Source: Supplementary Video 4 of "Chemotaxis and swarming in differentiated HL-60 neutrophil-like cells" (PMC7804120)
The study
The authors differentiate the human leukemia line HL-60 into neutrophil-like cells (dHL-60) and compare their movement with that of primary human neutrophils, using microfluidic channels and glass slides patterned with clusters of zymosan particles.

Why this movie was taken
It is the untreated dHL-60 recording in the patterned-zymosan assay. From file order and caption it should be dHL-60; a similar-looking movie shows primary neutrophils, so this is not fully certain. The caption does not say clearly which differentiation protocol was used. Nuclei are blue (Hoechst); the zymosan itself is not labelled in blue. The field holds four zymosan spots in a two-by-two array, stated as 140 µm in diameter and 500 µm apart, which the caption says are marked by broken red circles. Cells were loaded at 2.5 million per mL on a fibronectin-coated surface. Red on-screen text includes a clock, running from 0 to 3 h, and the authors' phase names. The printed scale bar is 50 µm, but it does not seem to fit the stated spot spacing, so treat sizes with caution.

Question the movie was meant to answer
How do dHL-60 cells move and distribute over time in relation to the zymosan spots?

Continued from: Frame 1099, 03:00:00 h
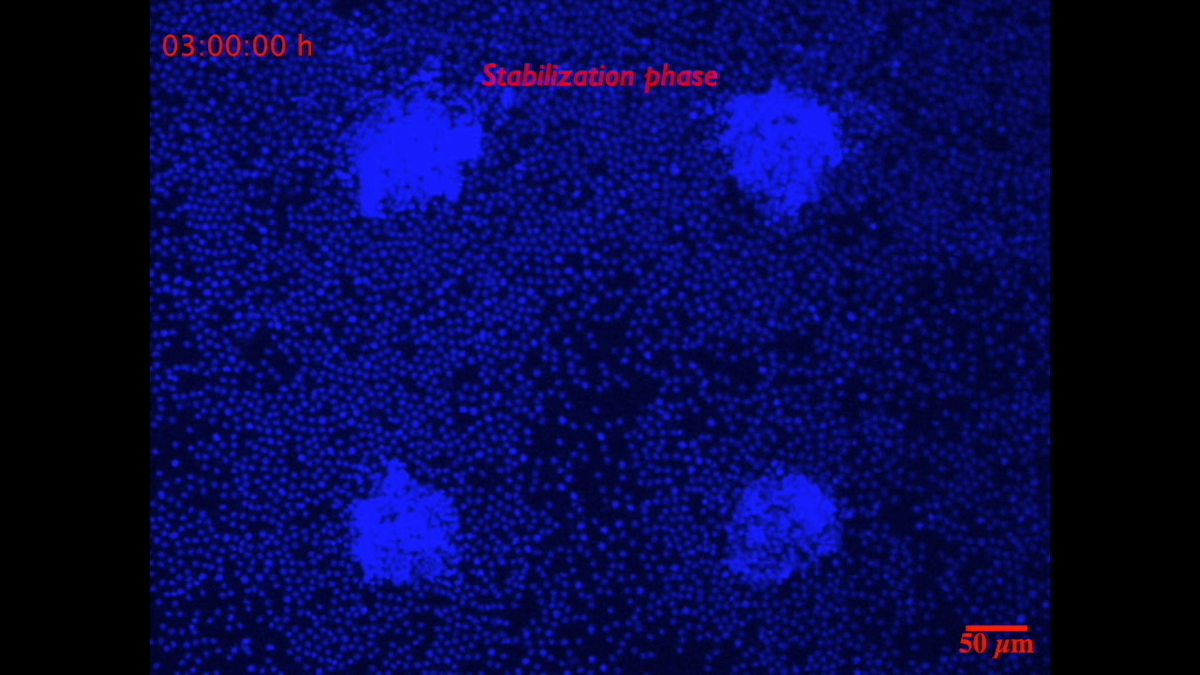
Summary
In neutrophils, zymosan engages receptors such as Dectin-1 and CR3, and engaged cells can release attractants such as LTB4 that recruit neighbours. Here Hoechst-stained nuclei of dHL-60 cells begin scattered without clusters. Visible nuclei then about double in 20 minutes, too fast for division, so settling, dye uptake or focus probably contributes. The lower-left target leads from about 15 to 25 minutes, and all four gather cells by 40. By 55 minutes the upper-left cluster condenses, the right-hand ones form rings and crowded halos surround the targets, probably reflecting a local attractant. Footprints stop widening at about 60 minutes for the upper targets, 80 for the lower-left and 95 for the lower-right, while cells keep packing in. The upper-right centre catches up with its rim only at 95–105 minutes, when the upper-left nuclei merge into a saturated signal, consistent with stacking. Clusters then reshape and probably shed small groups, and the lower-right centre fills slowly. Single cells remain outside throughout and become more numerous after the first hour, so the halos fade by 3 h.

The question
The movie answers partly. It clearly shows the distribution: cells go from scattered (0 h) to gathering on all four zymosan spots (40 minutes), then to dense, separate clusters (1 h 45) that persist with changing shapes at 2 h 35 and 3 h. Movement is answered less well. Redistribution and halos support recruitment, but images five minutes apart in a crowded layer do not give reliable paths, speeds or direction, and saturation prevents counting. In the companion primary-neutrophil movie, cells fill four compact discs by about 20 minutes and the surrounding layer stays thinned to 3 h, so dHL-60 cluster more slowly and less completely. In the companion movies of dHL-60 given BLT1/2 antagonists or MK-886, the captions report smaller swarms, which supports a role for LTB4; each marks only one spot near the edge of the field. No zymosan-free control was available, so specificity rests on the match between clusters and spots.

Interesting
1. Clusters stop widening while the single-cell layer nearby thickens and the halos fade. Particle contact may limit retention, or signalling may fade, for instance by GRK2-controlled desensitisation as in mouse neutrophils (PMC9038224). I am confident of the plateau and the fading but unsure of their cause. Labelling zymosan, varying spot size and measuring LTB4 over time would help separate these.

2. The right-hand targets fill at their rims before their centres, and the lower-right one stays ring-like for about two hours. Primary neutrophils pass through a similar ring at about 15 minutes and close it by 20, so rim-first filling may be a normal step that dHL-60 prolong. Early arrivals may stop at the first particles, or zymosan may be denser at spot edges. The rings are clear, but their cause is uncertain. Imaging labelled particles before loading, then tracking sparsely labelled cells, would test this.

3. The upper-left cluster extends tongues at 1 h 45, appears to shed a clump by about 2 h 10 and reshapes between 2 h 30 and 3 h. Stacked cells may be weakly anchored and pulled by actomyosin. I am moderately confident of shedding but speculating about force. Confocal imaging with faster sampling, plus integrin or myosin inhibition, would test it.

